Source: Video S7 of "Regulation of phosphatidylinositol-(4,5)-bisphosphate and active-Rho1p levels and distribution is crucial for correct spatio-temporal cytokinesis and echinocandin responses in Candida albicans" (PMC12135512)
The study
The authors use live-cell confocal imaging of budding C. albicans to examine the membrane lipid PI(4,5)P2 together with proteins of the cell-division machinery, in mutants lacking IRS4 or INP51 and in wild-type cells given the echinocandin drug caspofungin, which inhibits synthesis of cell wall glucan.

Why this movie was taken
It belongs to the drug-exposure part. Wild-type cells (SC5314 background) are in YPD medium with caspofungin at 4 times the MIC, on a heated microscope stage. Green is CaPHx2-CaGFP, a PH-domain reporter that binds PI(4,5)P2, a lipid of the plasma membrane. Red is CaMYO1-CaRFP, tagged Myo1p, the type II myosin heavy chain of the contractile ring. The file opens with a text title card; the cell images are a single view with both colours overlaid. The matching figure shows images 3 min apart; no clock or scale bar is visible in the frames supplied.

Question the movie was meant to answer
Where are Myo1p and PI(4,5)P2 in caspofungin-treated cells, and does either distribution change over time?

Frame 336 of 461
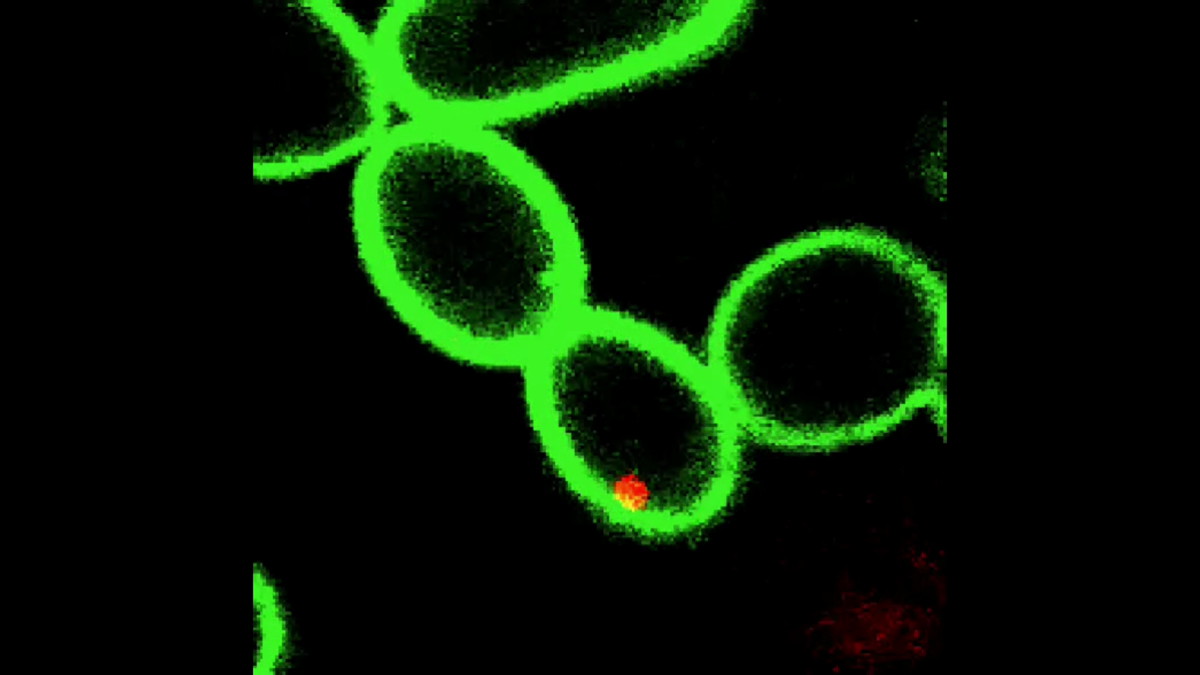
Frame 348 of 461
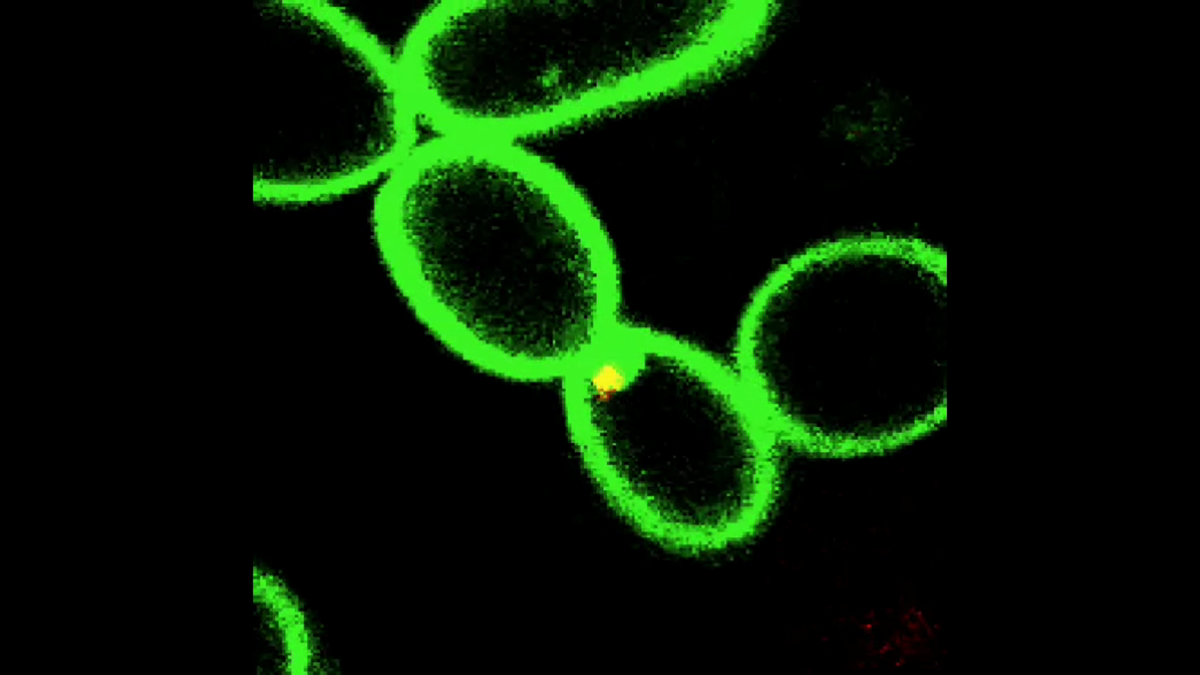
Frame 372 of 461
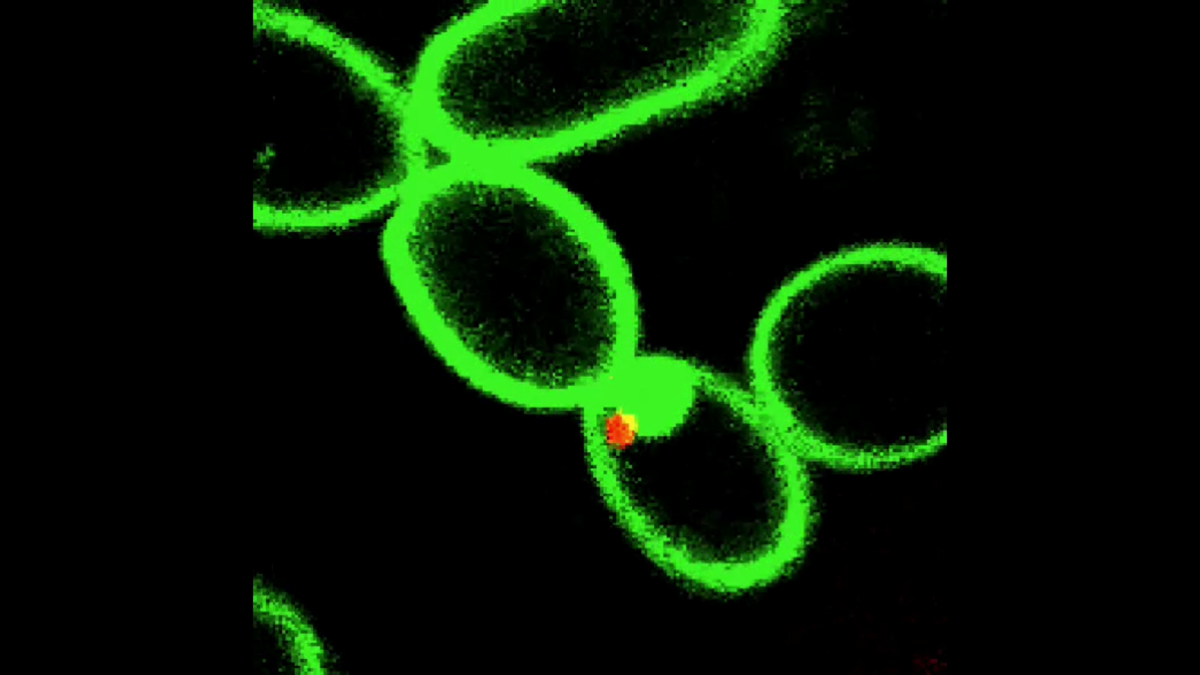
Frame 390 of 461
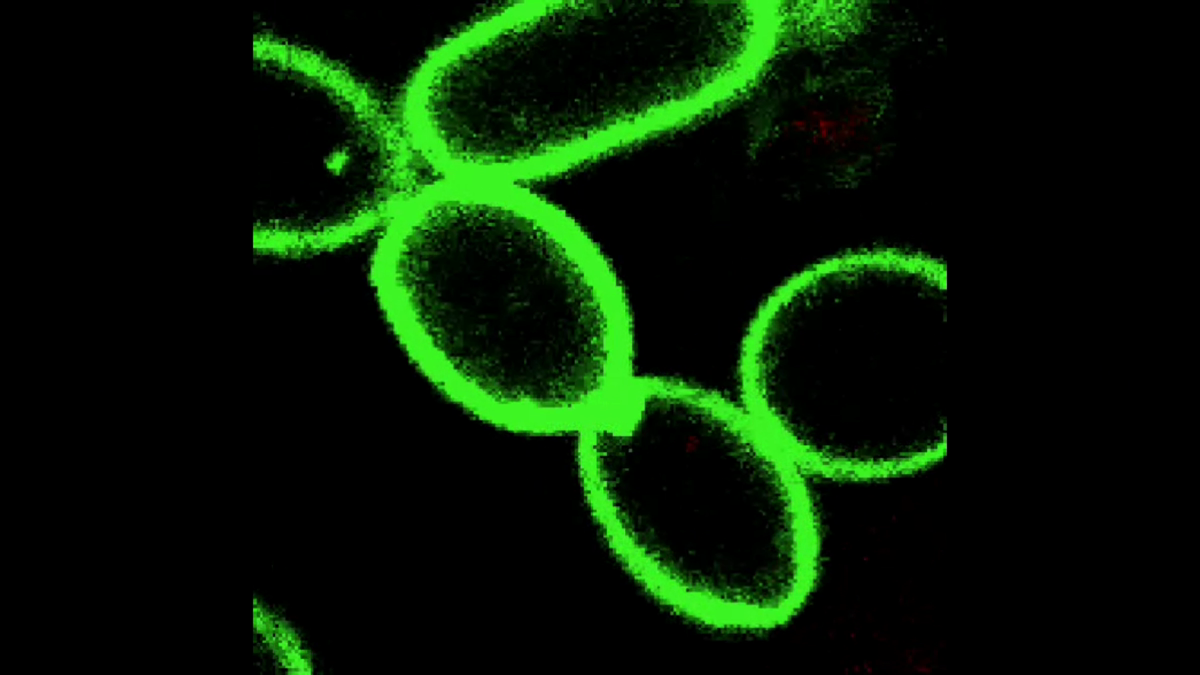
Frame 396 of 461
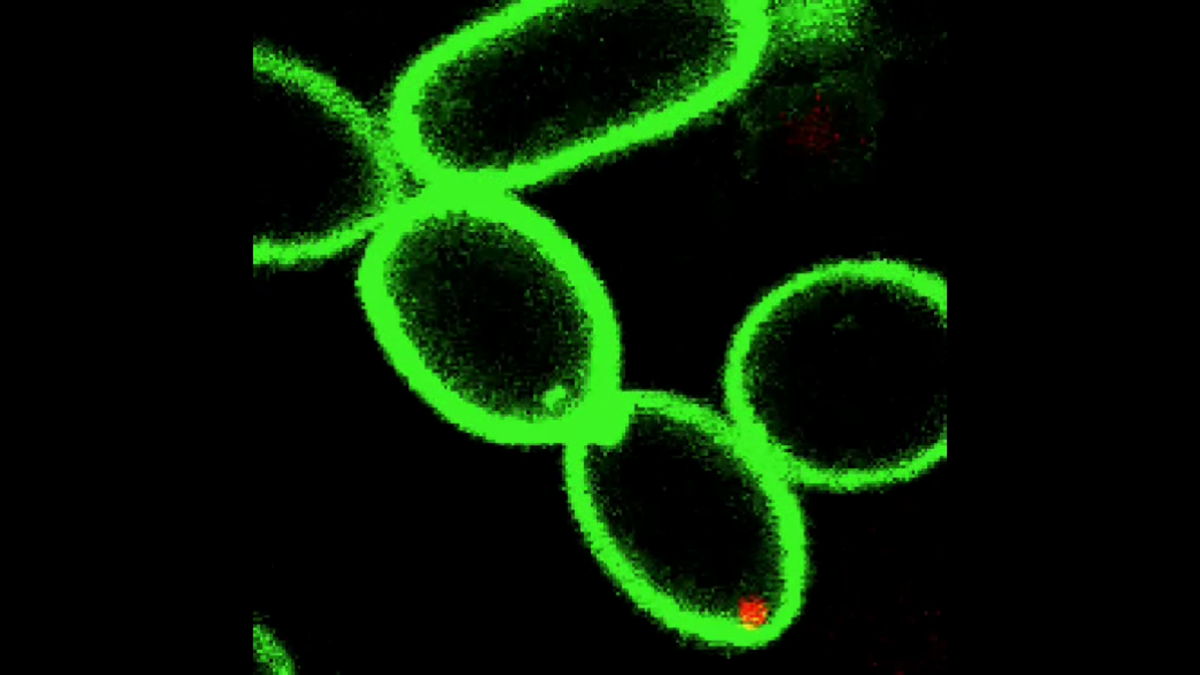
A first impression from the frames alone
One compact Myo1p focus makes a pole-to-junction-to-pole round trip with no neck ring seen. Frames: Myo1p is a compact focus at the distal cortex (336), sits off-centre at the junction (348-372), dims (378), is almost lost (390), then is bright at the distal pole again (396-420). No paired neck spots or band are seen. Established: a normal Myo1p programme goes from bud tip to neck and then to the next bud, so the route alone is not abnormal. Unusual here are the single off-centre focus at the junction and the return to the same cell's old growing pole with no visible constriction. Inference: a polarity-type competition between two cortical sites, old pole and division site, could make myosin alternate between them. A failed division attempt followed by resumed tip growth would look the same. One focal plane at about 3 min spacing cannot separate travel from dispersal and re-formation.

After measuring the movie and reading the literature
Myosin focus's tip-neck-tip trip is ordinary
In one drug-treated Candida cell a spot of tagged myosin goes from the bud tip to the division site and back to the far end, but an untreated cell in the same paper makes the same full trip, ending in a new bud.

What could not be tested comes first. Nothing in this movie marks the septum, septins, nuclei or polarity, so whether the pair finished dividing, and why the myosin moves, stay open.

The movement is real in one cell. A compact Myo1p focus is at the far pole at 0 min, three quarters of the way along at 3 min, at the junction from 6 to 24 min, just inside the daughter at 27 min, a speck at 30 min, and at the far pole again from 33 min. It stands far above residual green bleed-through and was measured relative to the cell, so drift is not the cause.

The reading of it as an unusual competition between two sites is not supported. The first reader said an untreated cell making the same trip would refute it. In untreated Video S3a one cell does so in full: bud tip, through the daughter, neck, back into the daughter, new bud. In untreated S3b one cell goes from tip to neck and leaves the neck before the clip ends. In treated S8 one cell goes from neck to a distal site where a bud later grows, with one mid-cell excursion on the way. Counting S7, the full trip is seen in 3 of 3 cells followed long enough, only one of them untreated. These are selected clips, so frequencies cannot be compared.

I infer that the S7 return marks the next bud. The far end narrows, from 0.51-0.69 to 0.39-0.53 of maximum width, but the narrowing starts just before the focus returns and no separate bud is visible before the edge. Resumed growth of the old tip after a failed division would look the same, and I leave it at about 20%.

'No ring' is not established either. Untreated cells have only a thin neck band beside the bright focus. In S7 a marginal neck signal, 12.5 against 10.0 for the next peak, appears at 0' only. The drug may weaken the band; saturated green prevents a fair test.

The paper already states the neck-tip-neck route for wild type and shows relocation to a new bud in Fig 8. Fig 7 covers this cell to 33' with a crop that omits the distal focus, so the S7 return is visible only in the movie. The abnormal part, the off-centre focus with a PI(4,5)P2 patch at the junction, is what the authors report.

The reporter is an extra copy, probably from a constitutive promoter, so the focus may not match native myosin, with or without drug.

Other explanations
1. Drug-caused competition between old pole and division site: about 4%. For: one dominant focus at a time; S8 shows one back-and-forth excursion at 65'. Against: same sequence in untreated S3a; used once each, in cell-cycle order, in S7. Needs a polarity marker: untested.
2. Failed division, then resumed growth of the same tip: about 20%. For: the pair stay attached, no constriction is seen, the pole tapers without a distinct bud. Against: same order in untreated S3a with a plain new bud; authors judge cytokinesis complete. Needs a septum or nuclear marker: untested. It would be a different meaning of the return, not of the route.
3. Focal plane and overlay hiding a neck band: cannot make the trip, but is a likely reason for 'no ring'. Untreated S3a/b show a thin faint band next to a bright tip focus; S7 uses RFP under saturated green. A real weakening of the band by the drug is not excluded.
4. Reporter behaviour: an extra MYO1-RFP copy at a chromosome 1 site, Methods giving ADH1-promoter plasmids for fusions. The travelling focus may not reflect native myosin. Applies with or without drug; untested.

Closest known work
Nearest: PMC12135512 (opened, source). Same reporter, same route; neck-tip-neck stated as normal and next-bud relocation shown in Fig 8 and in untreated Video S3a. Left as new: only the unmentioned S7 return, one more example.
PMC7710916 (opened, passages only): myosin-II review; S. cerevisiae Myo1 described as immobile scaffold during cytokinesis; no travelling tip focus in passages read.
PMC13730366 (opened, passages only): fungal cytokinesis review; ring work in C. albicans is limited; no tip focus in passages read.
PMC8546852 (opened, passages only): C. albicans Mlc1 and myosin V Myo2 in Spitzenkorper; a different myosin.
PMC12591035 (abstract only): Bni5 links Myo1 to septins at the neck in S. cerevisiae.

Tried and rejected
Drift, held frames and bleed-through as the source of the trip: rejected. Bleaching as the cause of dimming at 24-30 min: rejected, bright again at 33 min. Hidden neck ring by subtracting bleed-through: only a marginal signal at 0'. Pole shape to separate next bud from renewed tip growth: pole narrows but does not separate them. Neck stay across movies: not comparable. Searches for C. albicans Myo1p tip foci elsewhere: no separate report among titles and abstracts returned.

